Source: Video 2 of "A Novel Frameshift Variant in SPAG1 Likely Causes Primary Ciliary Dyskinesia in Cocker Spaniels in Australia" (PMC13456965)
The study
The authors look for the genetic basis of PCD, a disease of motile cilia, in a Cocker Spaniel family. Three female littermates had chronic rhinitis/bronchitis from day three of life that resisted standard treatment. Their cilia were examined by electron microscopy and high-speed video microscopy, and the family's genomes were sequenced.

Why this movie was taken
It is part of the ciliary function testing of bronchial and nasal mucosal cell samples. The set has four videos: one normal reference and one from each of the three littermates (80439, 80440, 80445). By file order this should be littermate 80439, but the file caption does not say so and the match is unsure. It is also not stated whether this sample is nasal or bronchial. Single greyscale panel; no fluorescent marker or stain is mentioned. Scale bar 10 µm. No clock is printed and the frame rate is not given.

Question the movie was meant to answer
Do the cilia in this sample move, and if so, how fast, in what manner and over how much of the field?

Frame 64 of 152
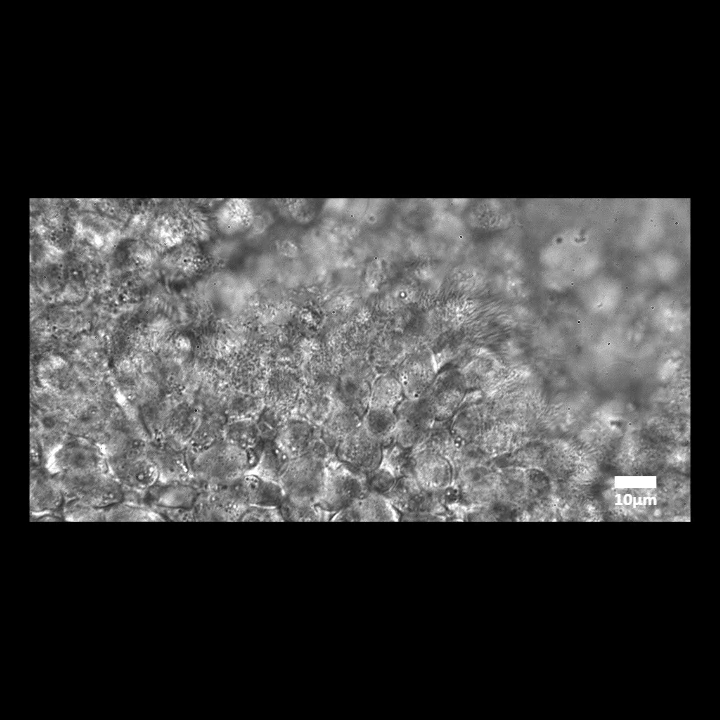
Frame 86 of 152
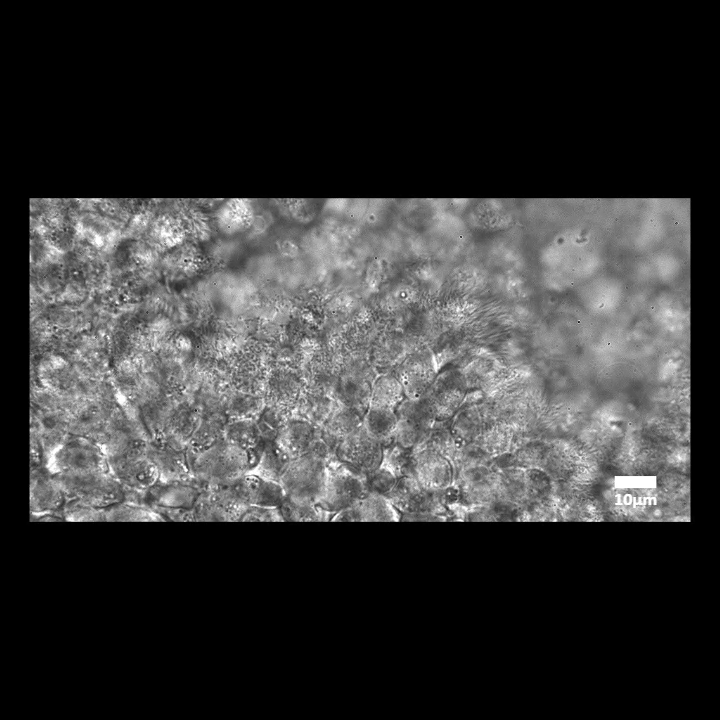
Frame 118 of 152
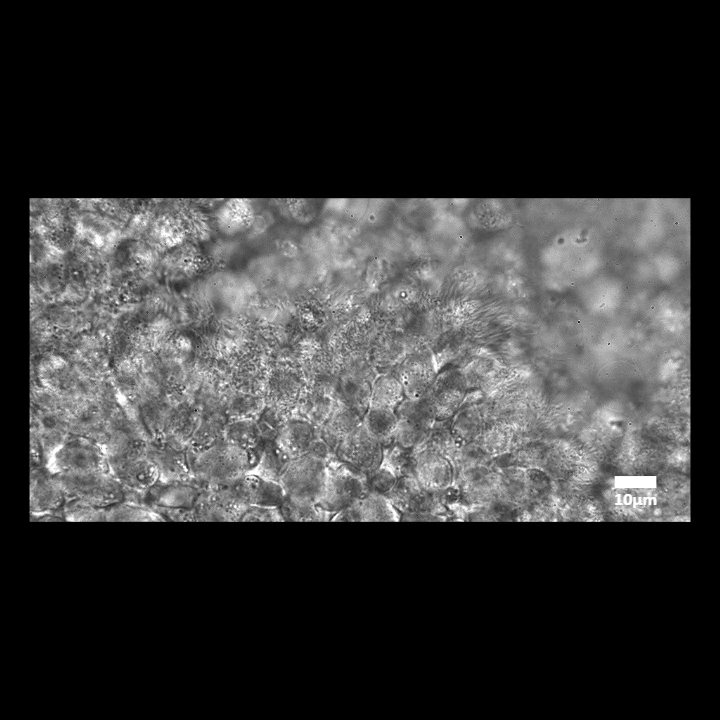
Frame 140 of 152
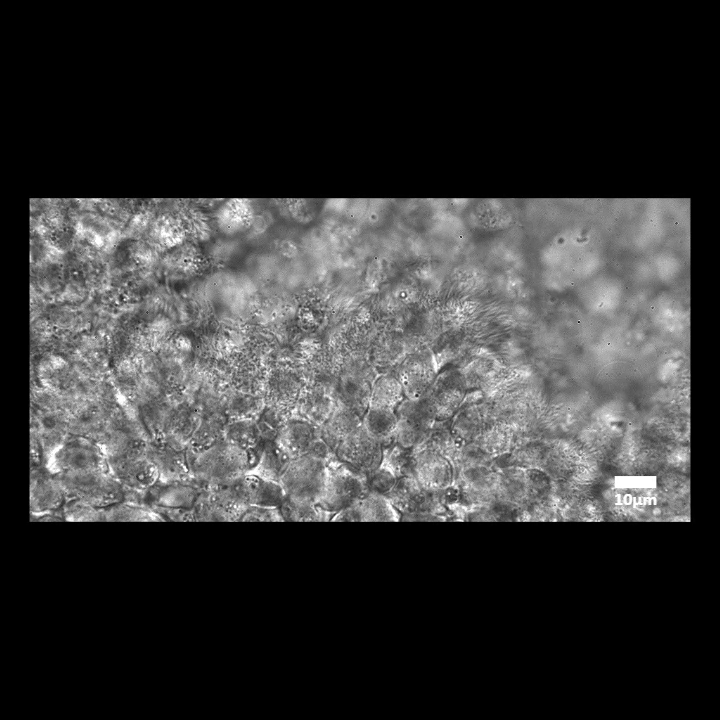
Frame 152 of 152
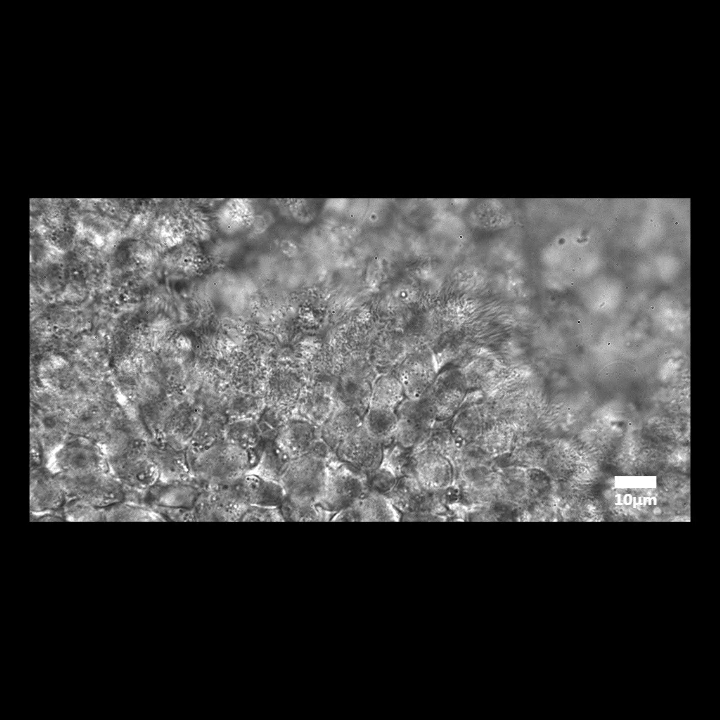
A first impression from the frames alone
A ciliary patch switches position once and then holds, instead of oscillating. In the kymograph the structure keeps one position for about 78 frames, crosses two to three micrometres in about 17 frames, and then holds the new position for about 45 frames. A return begins only near the end. Features directly on either side show the shared rocking but no such step, so drift of the preparation cannot explain it. A weak sinusoidal beat should keep moving through its cycle. A long hold at each end looks more like a cilium bundle with two preferred bends and rare switching between them. From established knowledge, normal bending needs dynein activity to alternate between opposite sides of the axoneme. My inference is that here the motors can still bend the shaft but the switch is delayed. A normal stroke includes only a short rest, and the normal fringe repeats in 75-80 frames, if the frame rates match. A bundle pushed by a neighbour or by mucus could also step and hold.

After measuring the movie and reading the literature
A slow ciliary patch rests, sweeps, rests
In a sick dog's airway sheet one small patch creeps, moves 2-3 micrometres in a quick sweep, nearly stops and starts back, which fits part of one slow ciliary beat and does not show a two-position switch.

The movement is real, in 1 patch, with one full sweep and one cut-off return. The tests that would fix its cause, a repeated cycle, single cilia in profile and a known frame rate, cannot be run on these clips.

After the shared rocking is removed, a patch near x 165, y 400 moves about 2-3 um, fastest in frames 77-92. A still reference area shows no step by the same measure, and rocking is small at that time. The holds are weaker than the first reader described: the patch creeps early, is nearly still only in about frames 55-67, slows after the sweep, and is returning by frames 142-150.

One and a half transitions cannot tell two preferred states from one slow beat. With no sweep before frame 77, a full cycle of this patch would last at least about 146 frames, against lag minima mostly of 56-80 in the normal fringe, if frame rates match. That is inference from a single patch.

Similar brief sweeps occur elsewhere: 13 of 56 moving tiles in this movie, though the eight highest fall in only four places, 15 of 58 in S4, 0 of 5 in S3, and 4 of 70 in the normal, all at one end of its fringe. In S4, two of four plotted lines clearly show slow drift and then a quick sweep. So the pattern is commoner in two affected movies than in the one normal movie, but one movie per dog does not allow a claim about affected dogs in general.

Several measurements go against a general lengthening of pauses. Intervals between speed peaks are not longer in affected movies (medians 59 and 48.5 frames, against 64.5), although short clips hide long ones. Sweeps are wider, not preserved (16.3 and 14.6 against 11.3). Two patches in this movie cycle every 77 and 88 frames, close to the normal movie. Typical peak-to-median speed differs little (2.13 and 2.49 against 1.87).

A fast stroke, slowed drift and recovery is the ordinary plan of isolated mouse tracheal cilia, and stroke pauses have been measured in human PCD by Papon and colleagues. The source paper reports residual slow beating but no timing within the beat.

I confirm the observation and do not support the switching reading. Part of a slow ciliary beat is most likely, about 60%. Passive displacement remains at about 25%, because single cilia are not resolved. Dynein switching is untested here. What is left as new is one example in a SPAG1 dog sample.

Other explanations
1. Passive displacement by neighbours, fluid, loose material or an optical shadow of a cell above (about 25%). For: small patch, cilia poorly resolved, some other slow patches look out of focus. Against: region looks ciliated, return begins, S4 shows similar motion in a visible fringe. Not excluded.

2. Two-state bundle with delayed dynein switching (about 7%). For: two dark positions and a quick transition. Against: one and a half transitions in 1 patch cannot show two preferred states; the holds creep; at least two other patches cycle smoothly.

3. Stage drift, focus or splice artefact (about 3%). Against: survives registration, is local, and the still reference area shows no step.

4. Irregular, non-periodic motion (about 5%): only one sweep is recorded, so periodicity is untested.

Vibration explains the tiles near x 600-630, y 417-435, excluded from the counts, but not this patch.

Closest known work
NEAREST: PMC3562218 (opened), Papon 2012, human PCD. It times the power stroke, recovery, and pauses after each stroke in single cilia, and states all quantitative parameters differ between PCD and non-PCD groups. Same: stroke-and-pause timing is a known altered feature of PCD. Left as new: only an example in one patch of a SPAG1 dog sample, without single-cilium resolution or a clock.

PMC6197291 (opened), isolated mouse tracheal cilia: fast effective stroke, slowed drift, recovery. Same temporal plan in normal axonemes.

PMC8471803 (opened), review: lists 'virtually immotile' pattern and pauses after each stroke as known measures.

PMC12347484 (opened), CFAP300 PCD: both arms lost, residual 0.9-1.25 Hz; no stroke timing seen.

PMC6249098 (opened): switching hypothesis; no bistable PCD cilia in the passages read.

PMC13762244 (opened): lower beat frequency in PCD cultures (3.62 v 9.61 Hz).

PMC3555703 (opened): planar strokes; no pauses in the passages read.

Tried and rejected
Rigid drift: rejected by registration. Phase-correlation registration failed on a software argument and was replaced by least squares. Uniqueness of the patch: rejected. Absence from the normal: rejected, 4 of 70 tiles. My earlier claims that sweep duration is near normal and that waiting is lengthened generally: withdrawn, since FWHM is longer (16.3 and 14.6 v 11.3) and peak intervals are not longer (59 and 48.5 v 64.5). My use of the 77- and 88-frame cycles as evidence of slowing: withdrawn, since the normal fringe gives similar lags. Retrace of outgoing and return paths: inconclusive, return cut off. Travelling wave: an area to the left changes at about frames 34-39, but the maps did not establish one wave. Frame rate: not recoverable. Literature searches 18 and 25 found no SPAG1 beat-pattern study in open text; that is not proof that none exists.

